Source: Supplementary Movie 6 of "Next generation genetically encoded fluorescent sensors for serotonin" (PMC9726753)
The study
The authors build a family of fluorescent serotonin (5-HT) sensors by replacing the third intracellular loop of the human 5-HT1A receptor with circularly permuted GFP. They make variants intended to differ in affinity and test them in cultured cells, brain slices and mice.

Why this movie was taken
It is part of the basic testing of one variant, which carries a superfolder version of the circularly permuted GFP, in living HEK cells. Green is the sensor itself, designed to sit in the plasma membrane and to change its brightness when serotonin binds. A single dose of 50 nM 5-HT is applied; the printed label "5-HT" marks the application. Single panel, 115 frames, scale bar 10 µm. Timing is uncertain: the movie list says 91 frames per second and 5 s in real time, but the methods for HEK cell imaging say 1 frame per second for 2 min. No clock is printed.

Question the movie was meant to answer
Does the sensor's fluorescence change when this low dose of serotonin is applied, and if so how, where and in which cells?

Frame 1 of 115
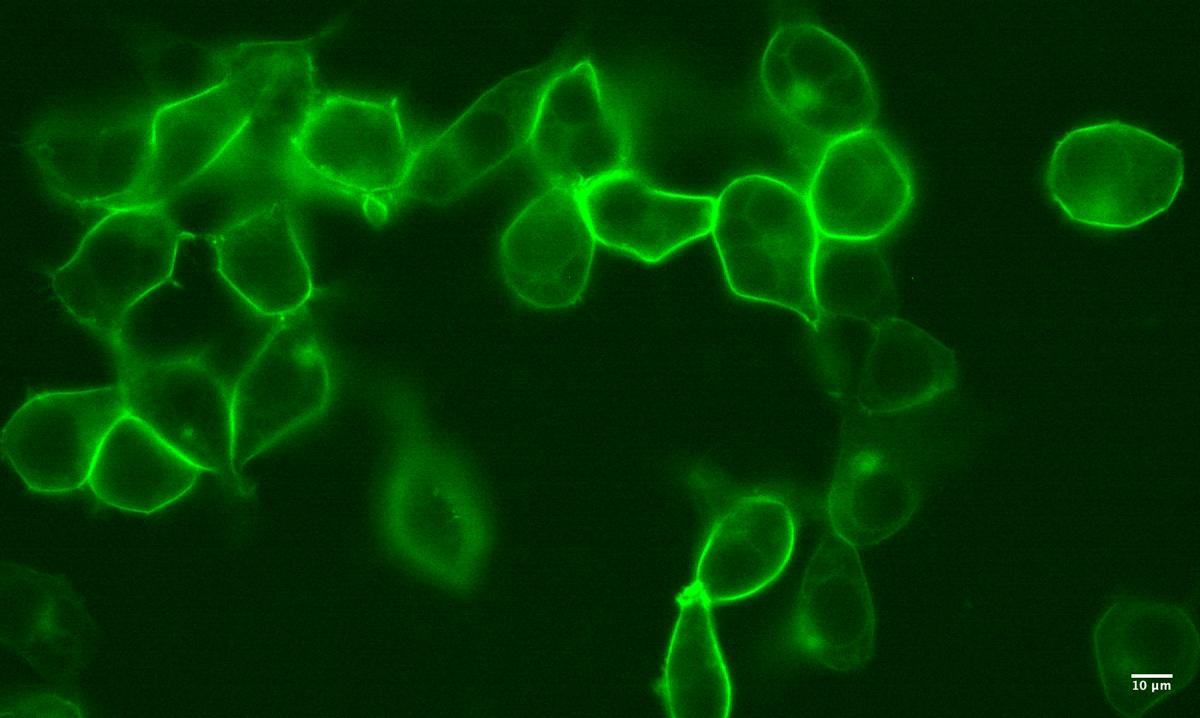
These HEK cells are making a serotonin sensor built from the human 5-HT1A receptor, a seven-helix G-protein-coupled receptor whose third intracellular loop has been replaced by circularly permuted superfolder GFP. Serotonin binds in a pocket reached from outside the cell. In receptors of this family, agonist binding shifts the helices flanking that loop, so here it should strain the GFP and alter the chromophore's surroundings, changing brightness without new protein being made. The experiment asks whether 50 nM serotonin occupies enough sensors to produce a visible change.

The cells are now at baseline, with no "5-HT" label yet. Most have delivered the sensor to the plasma membrane, which forms sharp outlines and extends into fine protrusions. Contacts are often brightest, probably because two sensor-bearing membranes lie together there. Fainter interior signal and compact patches, some beside dark, nucleus-like areas, are probably sensor in the ER, Golgi or endosomes, a pool that serotonin in the medium would not readily reach; some of the haze is out-of-focus membrane.

Outline brightness varies widely between cells, most likely reflecting expression level, so each cell's response must be judged against its own baseline. The resting glow shows that the unbound sensor is already partly fluorescent, assuming the medium is serotonin-free.

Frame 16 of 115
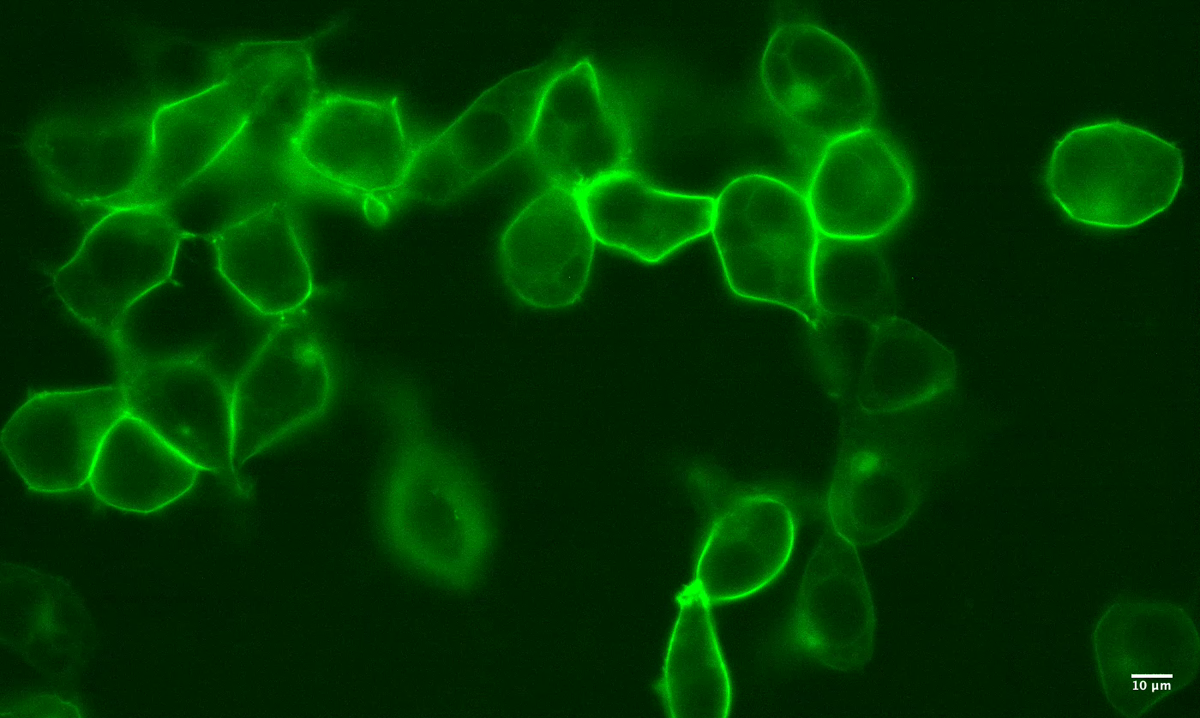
The sensor stays in its resting state. No "5-HT" label has appeared, and neither the plasma-membrane outlines nor the internal patches brighten in any cell. Membrane signal slips by only one or two per cent, which could be mild bleaching or a small focus drift and is too weak to read as a change in the receptor.

This steadiness is useful as a control. Without added ligand, the population of sensors shows no visible spontaneous switching, and the bright and dim cells keep their ranking, as expected if expression level sets it. The internal patches also stay beside the same nuclei, so no obvious wave of sensor delivery or internalisation is changing the surface pool. Cell shapes and contacts hold as well, so a later membrane-wide change in either direction could not easily be put down to cells moving or rounding up. Any serotonin response should therefore stand out against a nearly flat baseline.

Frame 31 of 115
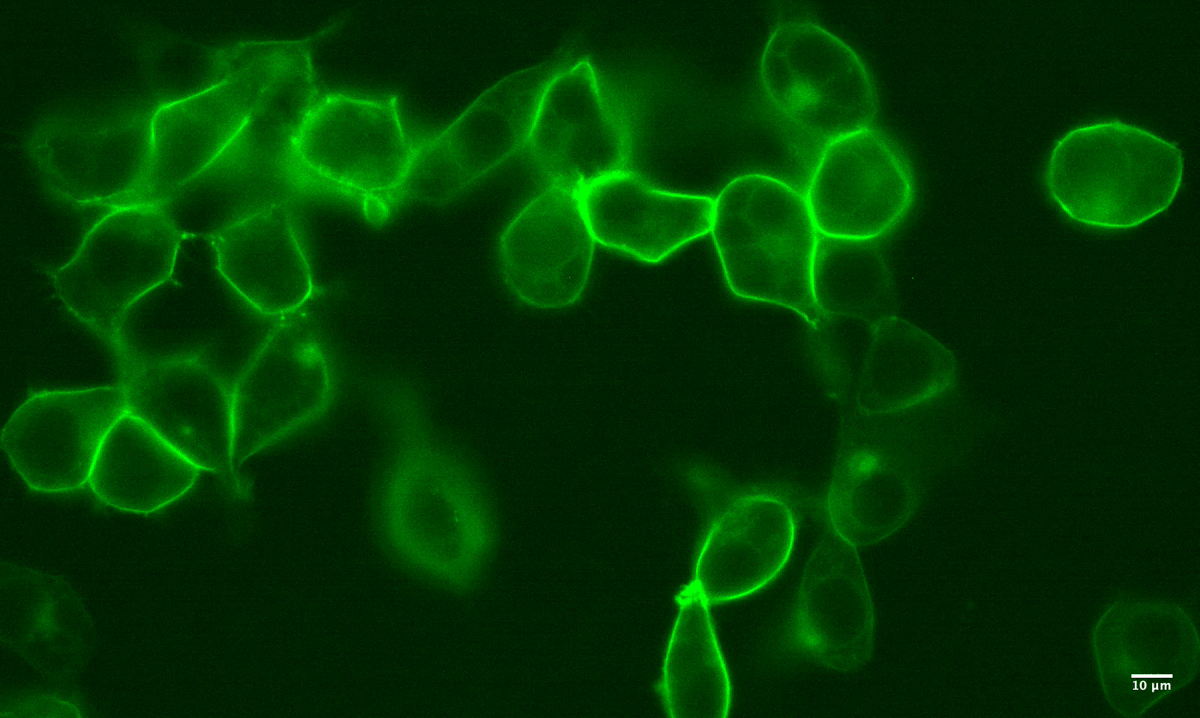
The sensor is still in its unbound state. No "5-HT" label has appeared, and no cell changes along its whole outer membrane, its contacts or its internal patches. The membrane signal has lost about one per cent more, consistent with mild bleaching. Sensors of this published family (sDarken) are bright when unbound and lose fluorescence on binding serotonin, so the response to look for is a dimming clearly steeper than this slow drift. One compact spot on the margin of the isolated cell has sharpened a little, probably a membrane fold; coming before the dose, it cannot be a serotonin effect.

How much this flat baseline says depends on the uncertain timing. At 1 frame per second it would cover about half a minute, long enough to show that sensor delivery, retrieval and bleaching are slow compared with a binding response. At 91 frames per second it would cover only a third of a second, too short for membrane traffic to show, so my earlier point about no wave of delivery or internalisation would then carry little weight. In either case, bright and faint cells keep their own resting levels, giving each cell a usable reference before the dose.

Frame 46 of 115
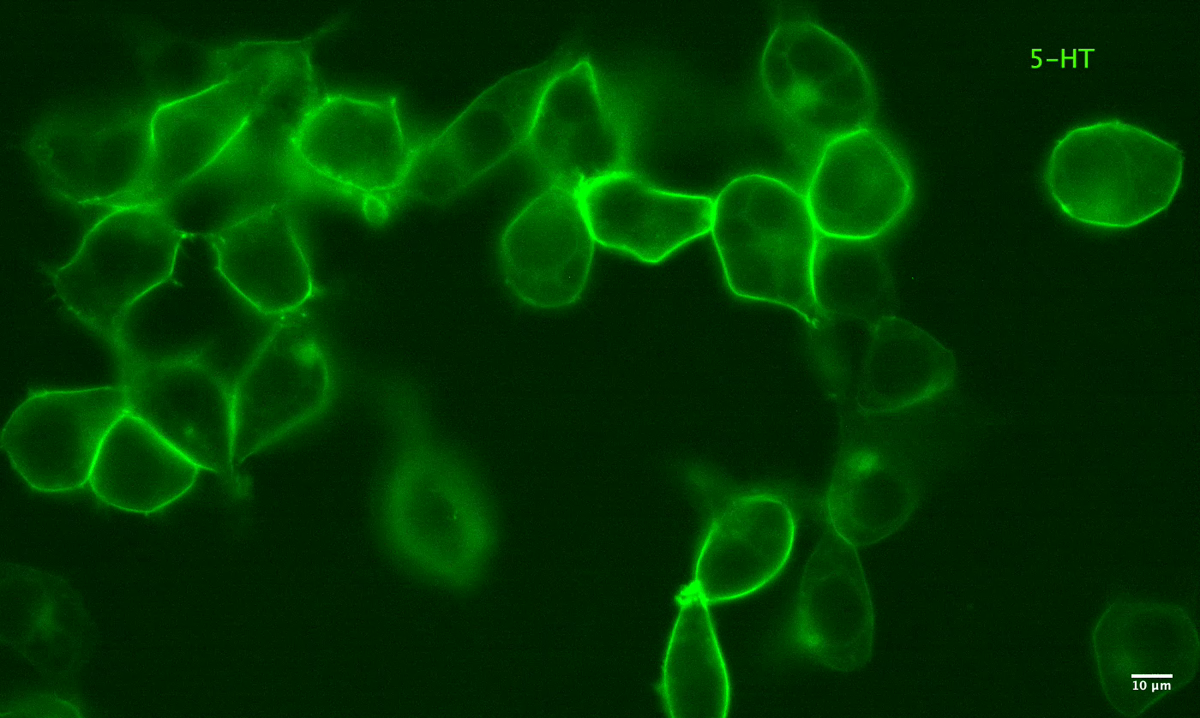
The cells have now been given 50 nM serotonin, and the surface sensor is at most starting to respond. The "5-HT" label appears at frame 40; over the next six frames no cell brightens and none shows a jump, but the membrane signal slips one to two per cent below its earlier trend. That is too little to see by eye, yet it leans in the direction expected if the first receptors are binding. Cell shapes and the internal patches are unchanged.

So small a start does not mean the sensor fails to detect this dose. Serotonin must first mix through the medium and reach the cells, and at a low concentration binding itself is slow: with association rates typical of small GPCR ligands, 50 nM would probably need seconds to tens of seconds to approach equilibrium. Six frames would be about 6 s at 1 frame per second, or less than 0.1 s at 91. Low occupancy, if this variant's affinity is weak, remains an alternative. The absence of any jump at the label also argues against an addition artefact.

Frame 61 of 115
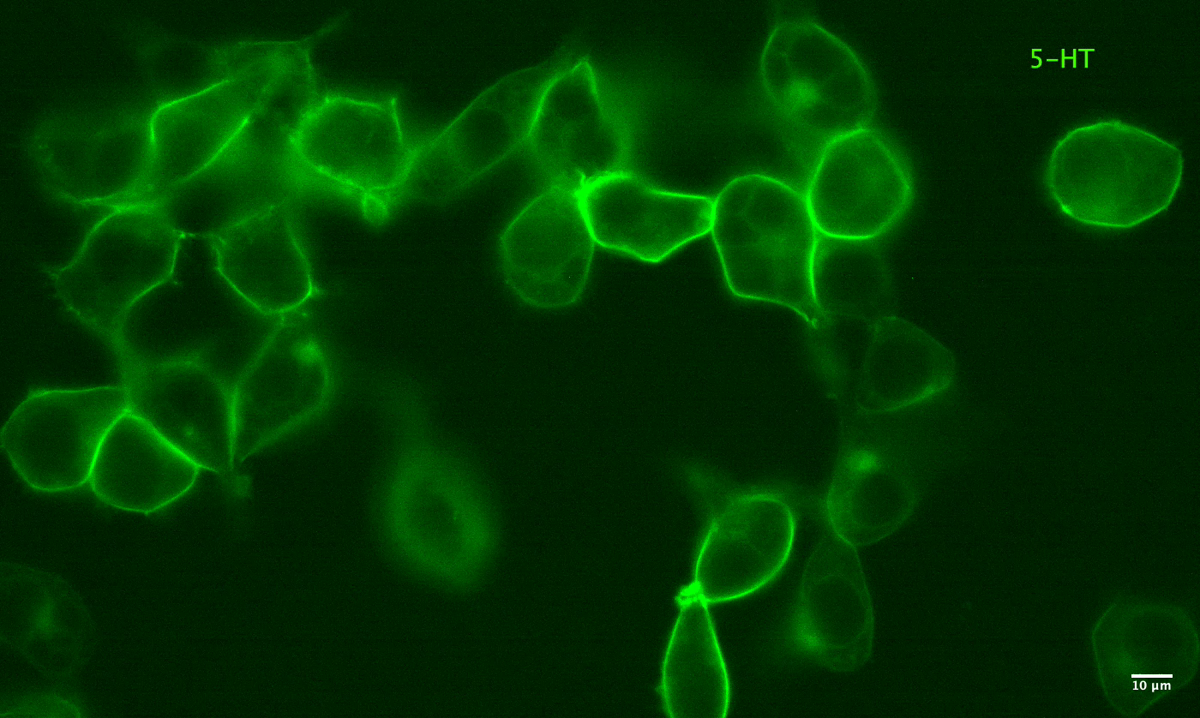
The sensor in the plasma membrane has begun to dim after the dose; no cell has brightened. Membrane signal across the field is now about 8 per cent below its pre-dose level, most of it lost since frame 46, and the loss per frame is several times the slow baseline drift. It is clearest in the crowded cluster, where it reaches about 13 per cent, and the out-of-focus rounded cell has faded as much. The change is gradual, with no sharp onset. Cell shapes, contacts and the internal patches keep their positions, so neither retraction nor bulk internalisation of the receptor explains it.

Dimming is the response expected from this sensor family: occupied receptors would probably disturb the GFP chromophore, with the sensor staying in the membrane. Two features favour binding over bleaching. The decline has steepened since the label, and compact patches beside several nuclei have lost only one or two per cent, as expected if serotonin reaches surface receptors but not the internal pool. The difference is still small, so I hold this reading with moderate confidence.

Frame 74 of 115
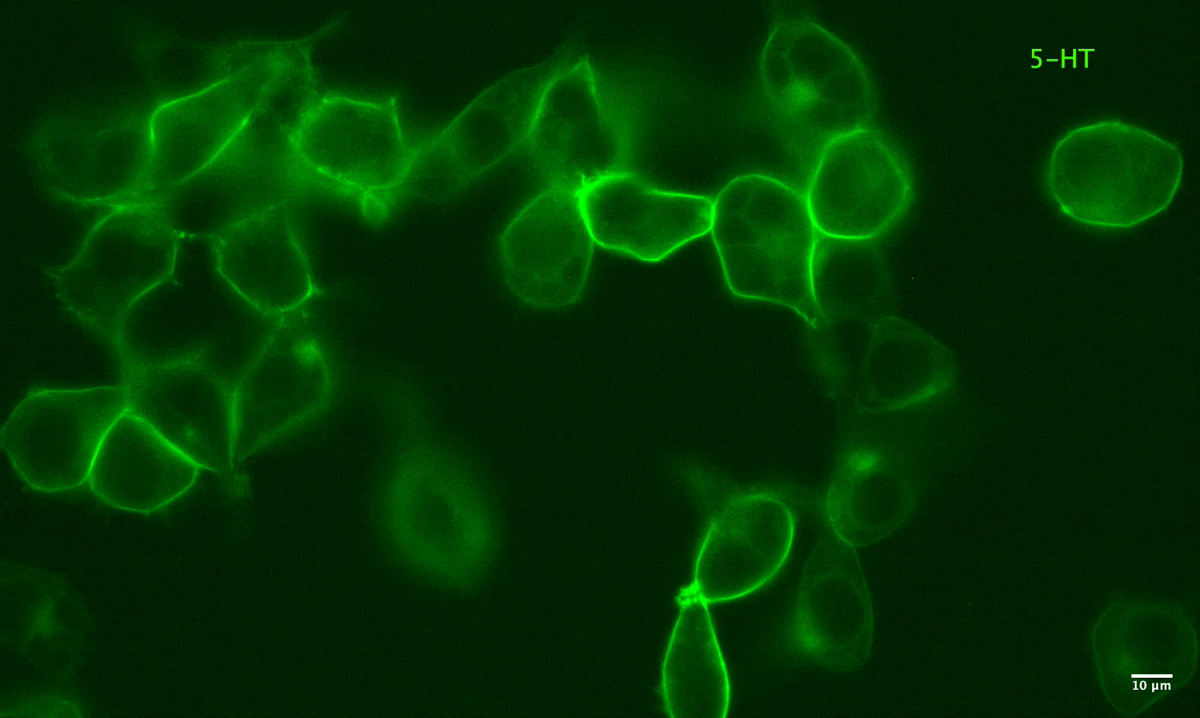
The sensor in the plasma membrane is now reporting serotonin by dimming at its fastest rate. Membrane signal has dropped from about 92 to 80 per cent of its pre-dose level since frame 61, close to 1 per cent per frame and roughly ten times the baseline drift. The loss is largest in the crowded cluster and around the isolated cell, at about a quarter, while compact patches beside several nuclei have lost only about 5 per cent. That contrast is what binding at the surface should produce: serotonin reaches receptors facing the medium and lowers their GFP fluorescence, whereas sensor inside the ER, Golgi or endosomes is largely sheltered. Uniform bleaching would dim both pools by a similar fraction. A focus change is also a poor explanation, because the blurred rounded cell, whose signal does not depend on a sharp outline, has faded by about a quarter too.

The loss builds gradually, as expected if serotonin arrives and occupancy rises slowly at 50 nM, and it remains partial. The most strongly expressing contacts still look bright, but they began at the top of the display range, so their early loss is hidden. Cell shapes hold and no shower of new internal spots appears, giving no sign that receptor removal causes the dimming.

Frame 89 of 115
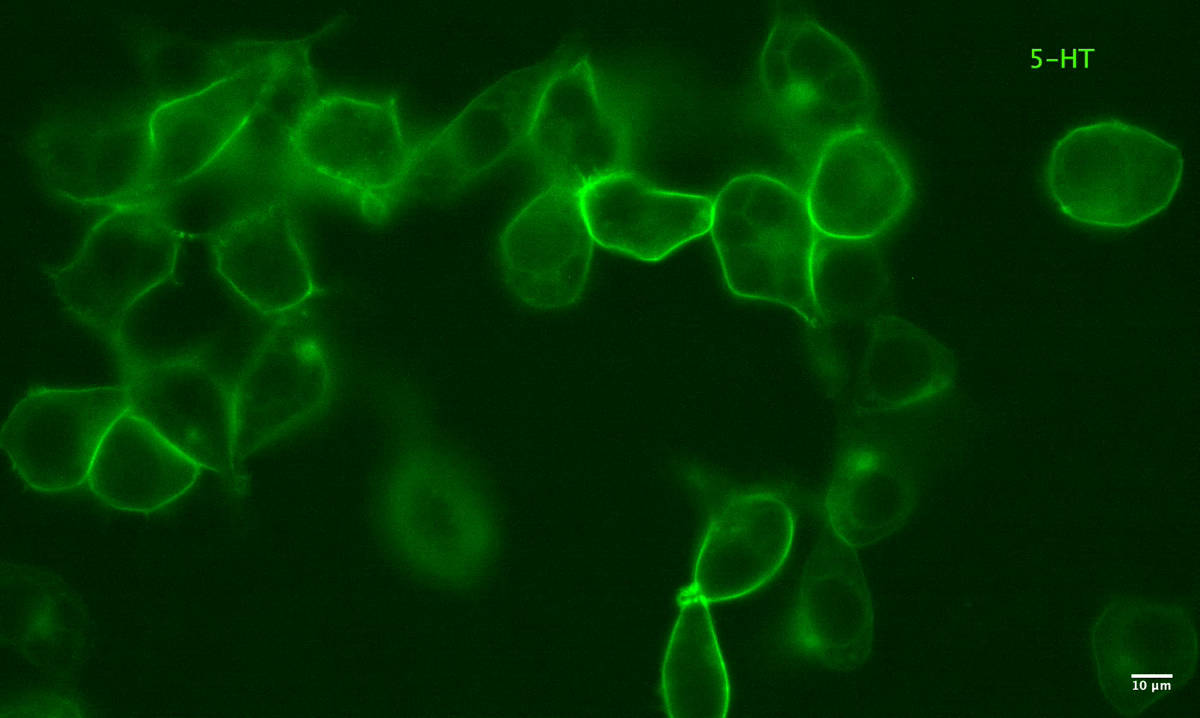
The sensor at the plasma membrane keeps dimming, with no step and no recovery. Membrane signal falls from about 80 to 71 per cent of its pre-dose level over these 15 frames, so the loss goes on but is slower than around frame 66. Free outlines in the crowded cluster and around the isolated cell are down by about a third, while the clearest patches beside nuclei still hold about 90 per cent. The slowing fits surface receptors approaching a partial occupancy set by 50 nM serotonin, with bound and unbound receptors exchanging. The lack of rebound is compatible with serotonin remaining available, although bleached sensor would not recover either.

Bleaching probably adds a little, since the baseline was already drifting down, but at the pre-dose rate it would account for only about 4 per cent since the label. The strongly expressing cells in the central chain now dim as well, running some frames behind the others, perhaps because their outlines began close to the display limit. Cell shapes, contacts and the larger patches persist, giving no sign of receptor internalisation. If the decline is binding, its slowness favours 1 frame per second, about 50 s after the label, since half a second would leave little time for mixing and binding.

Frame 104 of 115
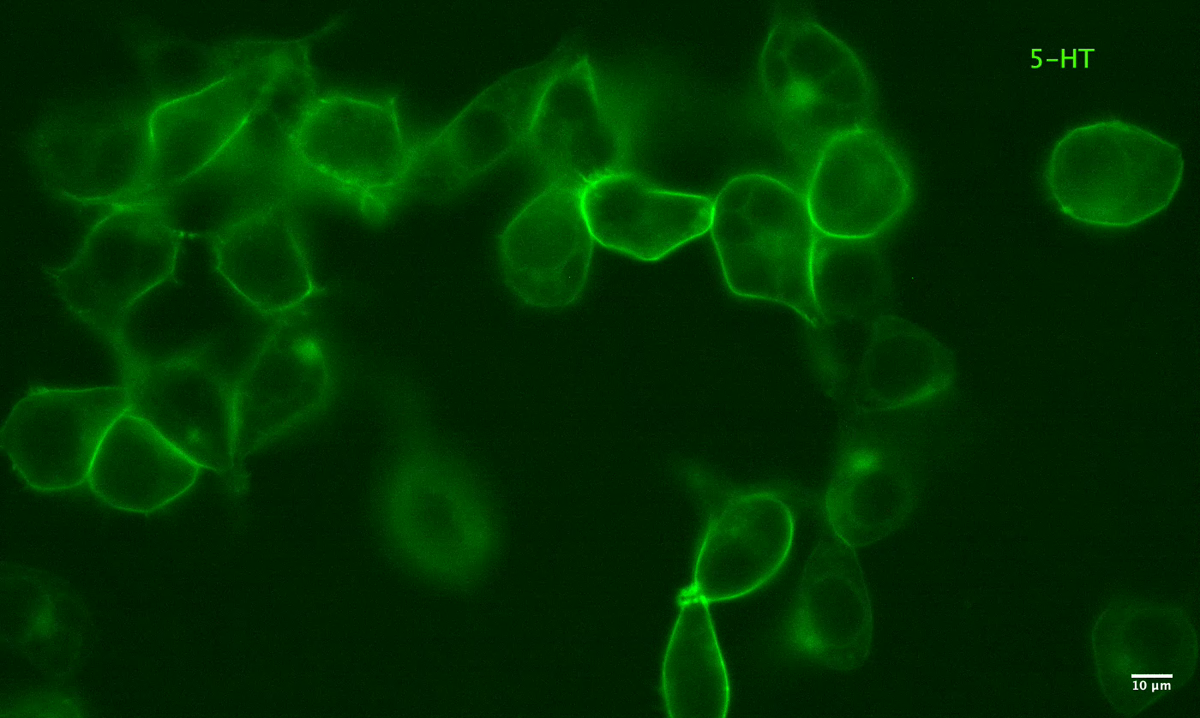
The surface sensor is still dimming, but much more slowly. Membrane signal falls from about 71 to 66 per cent of its pre-dose level over these 15 frames, less than half the peak rate, and no cell recovers. Receptors are probably nearing a steady state in which serotonin leaves and rebinds at similar rates, with residual bleaching beneath. The strongly expressing cells have lost about 30 per cent as well, so their membranes and contacts look bright because they started bright, and the response to 50 nM is partial everywhere.

The internal pool continues to separate from the surface pool. The clearest patches beside nuclei keep about 90 per cent of their brightness, whereas the membrane of the same cells and the blurred, out-of-focus cell have both lost about a third. Bleaching should have struck the patches too, and a small focus drift should have spared the blurred cell, so surface binding is the better explanation. Patches and cell shapes persist without a wave of new spots, so receptor internalisation is still not visible. Serotonin washout or a vehicle control would show how much of the loss is reversible.

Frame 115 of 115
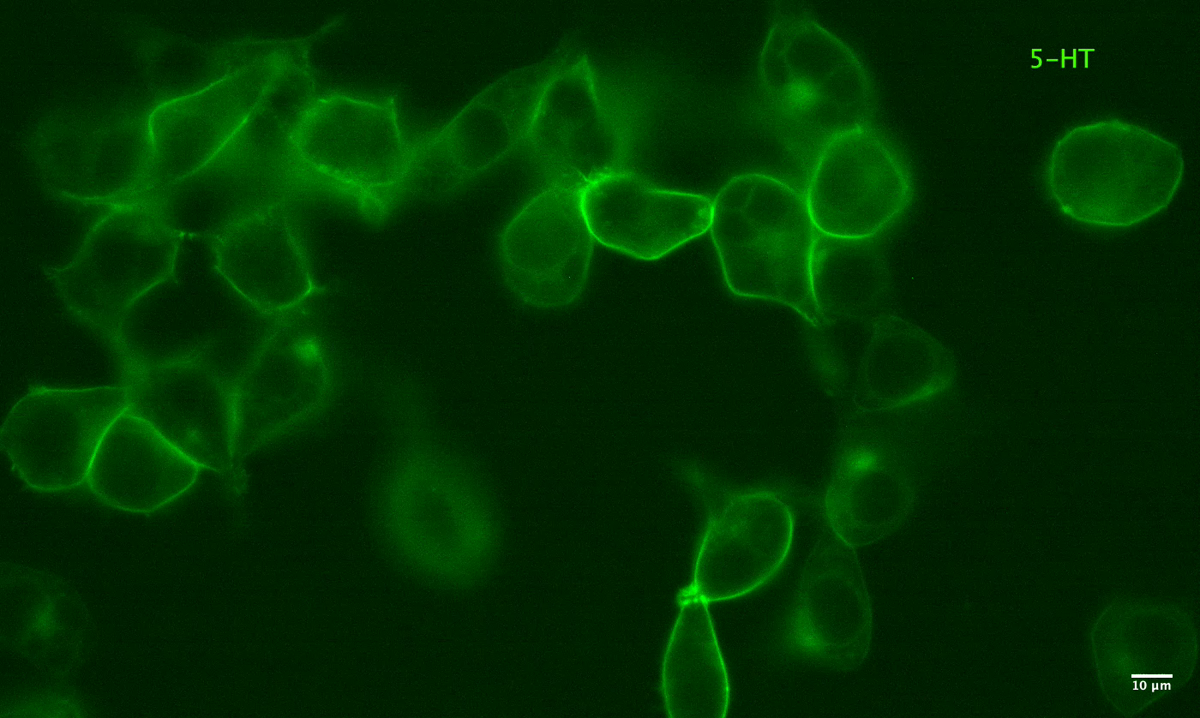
The surface sensor ends the movie dimmed by a little over a third. Across these last 11 frames membrane signal slips a further 2 to 3 per cent, to about 64 per cent of its pre-dose level, and no cell recovers. One small internal patch in the lower cluster becomes fainter, probably through slight movement out of focus, while the larger patches and cell shapes persist.

The remaining slope is shallow but still about three times the pre-dose drift, so the sensor is close to a steady partial occupancy without having quite reached it; residual bleaching probably contributes.

Overall, these cells show a gradual, substantial dimming after 50 nM serotonin, shared by essentially every membrane and without any brightening or visible internalisation. Carrying the pre-dose drift forward would explain only about 6 per cent, leaving roughly 30 per cent that follows the dose. The clearest internal patches lost only about 10 per cent, which places the loss at the cell surface. Serotonin binding is therefore the best explanation; vehicle and washout records would be needed to show that it is reversible and to set its exact size.

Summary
These HEK cells carry a serotonin sensor, a 5-HT1A receptor with circularly permuted superfolder GFP replacing its third intracellular loop. Serotonin binding from outside should change GFP brightness by shifting the receptor's helices; published sensors of this family dim when bound. Unbound sensor already glows at the plasma membrane, with a smaller pool in patches beside nuclei.

Before the dose (frames 1 to 39), the sensor was nearly steady, fading by less than 0.1 per cent per frame. The label appears at frame 40, with no jump. Membranes then dimmed along a smooth S-shaped course: about 2 per cent down by frame 46, 8 by 61, 20 by 74, 29 by 89 and 36 at the end. The fall was fastest near frame 66 and half complete by about frame 73. There was no recovery, major shape change or visible internalisation.

At 1 frame per second, the dose comes at about 40 s and the record lasts about 115 s, close to the stated 2 min. At 91 per second it would last only 1.3 s, not 5 s. The study's 800 nM sDarken movie, listed as 1 frame per second, has nearly the same length and the label at the same frame, so the slower rate is more likely, but unconfirmed.

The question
Yes. After 50 nM serotonin, sensor fluorescence falls by about 36 per cent at the plasma membrane, roughly 30 per cent beyond the pre-dose drift. Essentially every sensor-bearing cell responds and none brightens. Membranes end at roughly 60 to 68 per cent of baseline in most cells (compare frames 39, 61, 74, 89 and 115), with no directional wave across the field. Strongly expressing cells dim too; they look bright at the end because they began bright, some at the display limit. Several compact internal patches lose only about 10 per cent.

This is best explained by serotonin binding. The decline steepens about tenfold after the dose, then slows. Bleaching should also have dimmed the patches, and focus drift should have spared the already blurred cell, which lost about a third. In the study's movie of the low-affinity variant with 1 μM serotonin, brightness drifts down almost linearly, by about 10 per cent over the same interval, with no break at the label. In the 800 nM movie of the present variant, bright membranes lose a little over half, so the 50 nM response is partial. Vehicle and washout records would still be needed to show reversibility.

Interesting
First, patches beside several nuclei persist while outlines weaken, and their excess over the surrounding cell hardly changes in the clearest three. They may be sensor in the ER or Golgi, sheltered because serotonin does not generally cross membranes (PMC13209151); this would lower any whole-cell response. I am fairly sure of the internal pool, less sure of its identity. Organelle markers, and surface versus internal traces during a saturating dose, would test this.

Second, in the lower left cluster one bright cell's contacts dim later than its free edge: about 5 per cent down at frame 61 against 17, though both end 33 to 42 per cent down. Slower serotonin entry between cells is possible, but another contact nearby dims early, and the brightest contacts are near the display limit. Confidence in restricted access is low. Confocal traces of contact and free membrane in the same cell, alongside a diffusible dye, would separate these.

Third, the time course may reflect serotonin's arrival more than binding. With a 16-fold higher dose the 800 nM movie still takes about 24 frames from label to half-response, against about 33 here, far less than a binding-limited rate would predict. I am moderately confident, since these are different dishes. Adding a dye to the serotonin solution would show when it reaches the cells.

Fourth, a few cells contain rounded dark compartments divided by faint sensor-bearing boundaries, visible from frame 1 in the uppermost cell on the right and in one central cell. They could be vacuoles from overexpression, or lobed or multiple nuclei. Identity is uncertain; DNA and lysosomal dyes, compared across expression levels, would decide.

